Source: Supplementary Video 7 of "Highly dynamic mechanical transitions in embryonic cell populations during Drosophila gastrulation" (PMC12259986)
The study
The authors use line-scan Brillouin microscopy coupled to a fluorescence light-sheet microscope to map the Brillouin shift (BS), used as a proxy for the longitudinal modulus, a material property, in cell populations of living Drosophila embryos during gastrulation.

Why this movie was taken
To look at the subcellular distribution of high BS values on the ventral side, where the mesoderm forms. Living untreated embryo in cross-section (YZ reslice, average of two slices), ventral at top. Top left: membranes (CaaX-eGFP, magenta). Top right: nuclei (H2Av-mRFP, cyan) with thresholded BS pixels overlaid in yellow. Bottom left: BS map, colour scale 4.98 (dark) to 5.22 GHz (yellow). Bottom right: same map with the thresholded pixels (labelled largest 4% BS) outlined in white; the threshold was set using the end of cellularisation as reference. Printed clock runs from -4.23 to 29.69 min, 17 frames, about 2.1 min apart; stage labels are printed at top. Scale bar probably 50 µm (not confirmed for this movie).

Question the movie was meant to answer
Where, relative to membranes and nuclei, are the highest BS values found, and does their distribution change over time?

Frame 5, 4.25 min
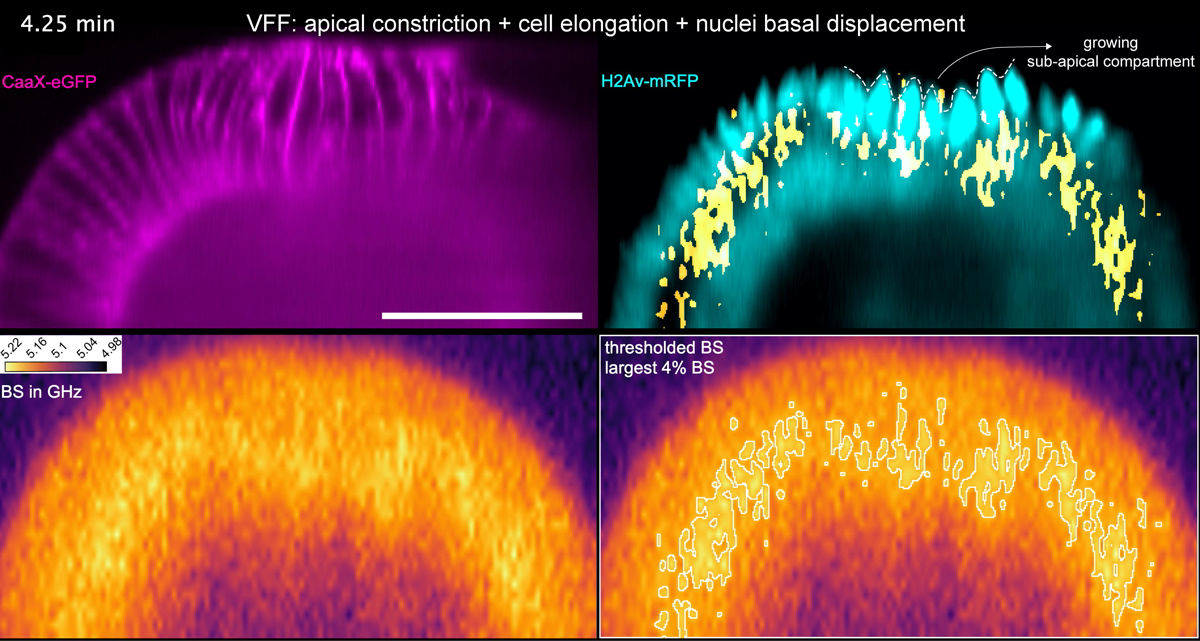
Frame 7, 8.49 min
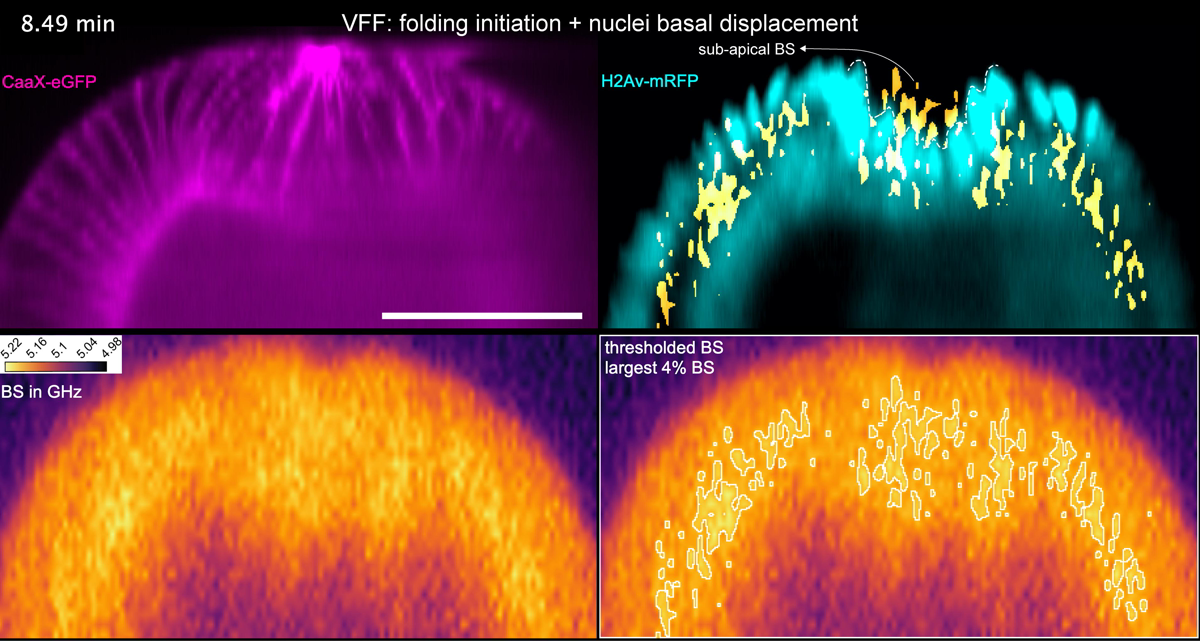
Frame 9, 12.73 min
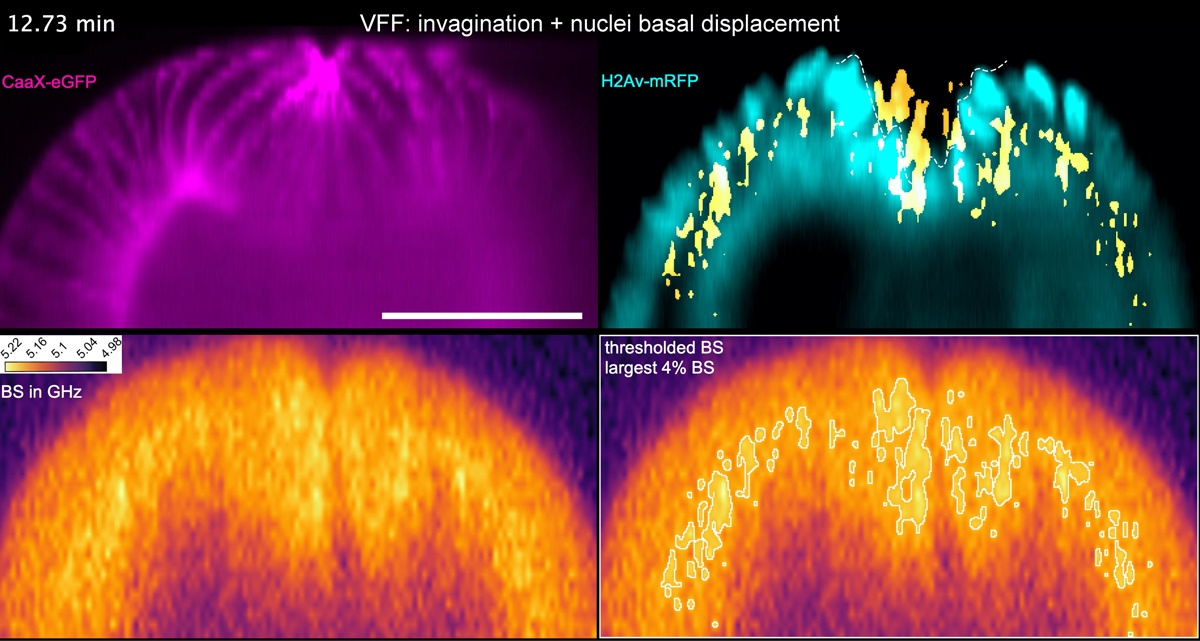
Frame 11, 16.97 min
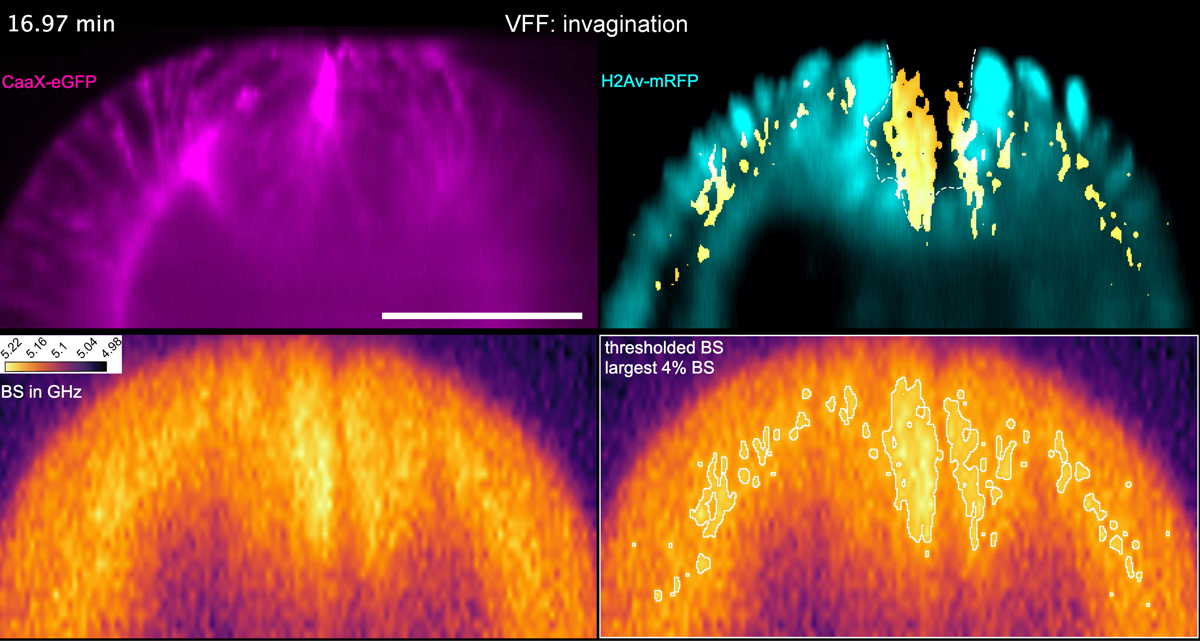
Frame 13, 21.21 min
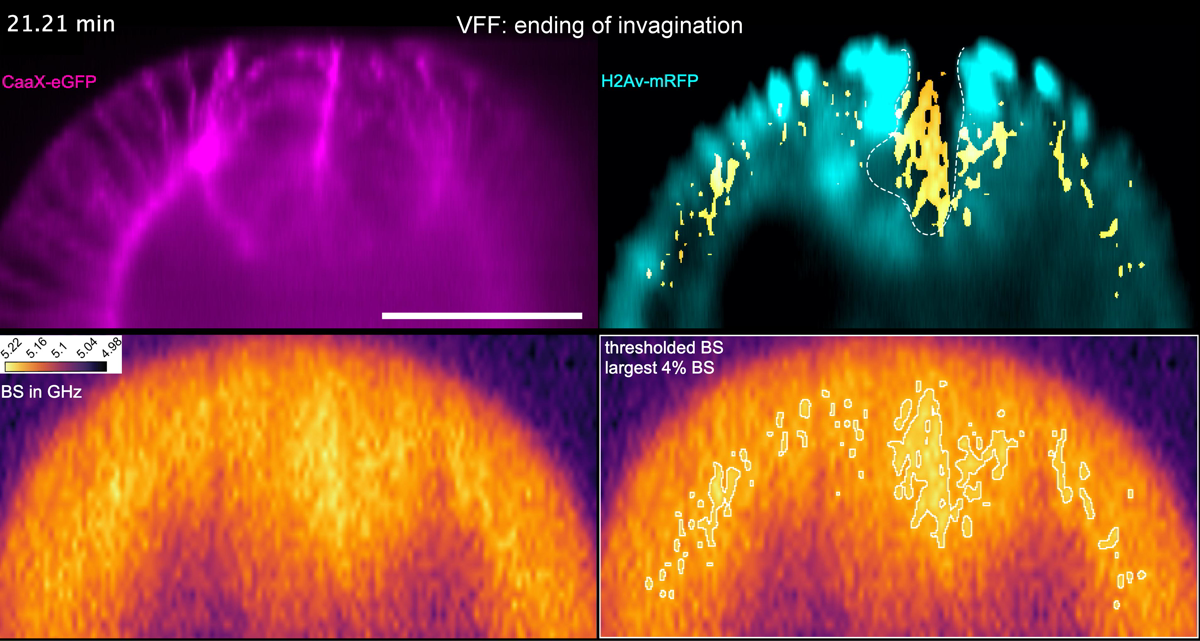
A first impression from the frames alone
A transient high-BS compartment builds in folding cells and is lost when folding ends. Seen: specks appear above the sinking nuclei at about 4-6 min, clusters at 8.5 min, a solid column at about 15-17 min. The column narrows after about 19 min and is in pieces by 29.69 min. The cells start with high BS almost only below their nuclei, so a new compartment is added. Most of it lies below the dense CaaX-eGFP apical focus, which does not suit the apical actomyosin sheet as the main source. Inference: a reversible cytoplasmic state, such as apical-basal microtubules or compacted organelle-rich cytoplasm, is tuned to the folding phase. BS also depends on density, refractive index and water content, so stiffening is not proven.

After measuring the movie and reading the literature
Folding cells briefly raise an optical stiffness signal
As the fly embryo's future muscle layer folds inward, the cytoplasm above the sinking nuclei briefly shows a higher Brillouin signal, an indirect readout of stiffness; the authors made this movie to show exactly that, and they report and plot it.

What is untested comes first. I could not segment nuclei, correct for density or refractive index, or separate microtubule loss from folding. The cause is therefore not established here.

During ventral furrow formation, mesoderm cells constrict apically, lengthen and shift their nuclei basally. The reader noticed that a high Brillouin shift (BS) builds above those nuclei, peaks in invagination and fades. This is real. After converting colours to GHz, the midline box rises from 5.1625 GHz at onset to 5.1844 at 17 min and falls to 5.1748 by 29.7 min, while both flank boxes decline. The largest thresholded patch grows from 322-618 pixels to 5215, then shrinks to 1099.

Several measurements temper it. By depth, the 0-17 min rise is 12-13 MHz in the two upper bands but 36 MHz in the deepest, so cell deepening supplies much of the box average. The signal is not fully lost: a strip remains on the membrane seam and may not be mesodermal cytoplasm. High BS existed below the nuclei from the start.

The transient rise appears in 3 of 3 other ventral movies, measured in one (Video 3) and judged by eye in two. Lateral tissue, the one contrast measured, shows no rise. The twist homozygote shows no similar column by eye; the authors call its rise strongly reduced.

In this movie the depth-profile maximum stays near its starting level until 10.6 min while the high zone deepens, then climbs by 12.6 MHz above the highest pre-folding value. That suggests spreading before intensification. Video 3 is gradual, so the sequence is clear in 1 of 2 movies; it remains a lead.

The source paper reports the finding. It describes sub-apical localisation from this very video, shows it in Fig. 2b, plots the transient in Fig. 1c, argues against actomyosin and lipid droplets and proposes aligned microtubules. The nearest other paper, PMC10172129, had already shown the tissue-level transient in three embryos.

The microtubule reading is plausible but unsettled. Colcemid embryos (N=5) rise similarly at first, then peak lower. The drug also disrupts shape and invagination, as the authors concede, and most alignment precedes the main intensification. BS is not modulus, and correlative work warns against ignoring density and refractive index. 'Tuned to folding' is, on this evidence, a correlation.

The observation as written is not new.

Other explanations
1. Display or threshold artefact: for, fixed threshold set by an ImageJ default at end of cellularisation; against, unthresholded map shows the rise. 3%.
2. Optical path, scattering or furrow geometry: for, bright strips flank a dark vertical line under the furrow and are streaky in depth; against, the rise starts before a deep furrow, and flanks fall. Not tested directly. 12% as main cause.
3. Nuclear displacement plus cell deepening alone: for, no new profile maximum until after 10.6 min, and the largest rise is in the deepest band; against, the later maximum exceeds the highest pre-folding value by 12.6 MHz. 15% as whole cause, about 60% for the early part.
4. Apical actomyosin: for, BS profile follows the known myosin gradient and a small fraction overlaps; against, most signal lies below the focus, and the authors report a rise in myosin-independent dorsal folds. 10%.
5. Lipid droplets: authors report no overlap; I did not open that video. 3%.
6. Crowding or organelle packing changing density or refractive index: untested; authors argue against from proteomics and constant cell volume. 25%.
7. Apposed apical surfaces at the late midline: from 25 min the BS peak (x 314-320) sits on the CaaX seam (x 315-326), so the remnant may be seam or neighbouring cells. 50% for the remnant only.

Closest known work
PMC12259986 (source; opened in parts): same video, same claim, same proposed cause. Nothing in the finding as written is left as new.
PMC10172129 (Nature Methods 2023; opened in passages), nearest other paper: same group and instrument, mean BS in the prospective mesoderm rises 10-20 MHz from apical constriction until invagination, n=3 embryos. Differs: tissue average, no sub-apical localisation or microtubule test in the passages read.
PMC8816383 (eLife 2022; opened in passages): BS with refractive index and density; ignoring them can mislead. Supports the caution only.
PMC9823106 (chick neural tube closure, Brillouin time-lapse; abstract opening only) and PMC7732746 (nuclear vs cytoplasmic density; abstract opening only).
Left beyond these: only the tentative spread-then-intensify sequence, clear in 1 of 2 movies measured.

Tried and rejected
Colour inversion through the drawn bar rejected for bad fit, replaced by inferno. Upward drift rejected: flanks fall. Overlay misregistration rejected. A clean two-step sequence as a general rule rejected: Video 3 is gradual. The box mean as a measure of sub-apical change rejected: its largest contribution is the deep band. Seam/BS comparison before about 12 min unusable because the seam finder jumps between membranes. Whole-frame 99th percentile in Videos 3 and 5 contaminated by the colour bar and ignored. Video 5 negative control: profile maximum 5.1807 to 5.1714 GHz by 19 min, scatter of a few MHz (one value up 3.4 MHz at 12.7 min, then down); printout cut after 21 min. In Video 3 my fixed window does not fall below onset by 46.5 min (5.1796 vs 5.1764), unlike the authors' masked mesoderm mean of -17 MHz at about 31 min; the fixed window later includes ectoderm, so it cannot test the late loss.

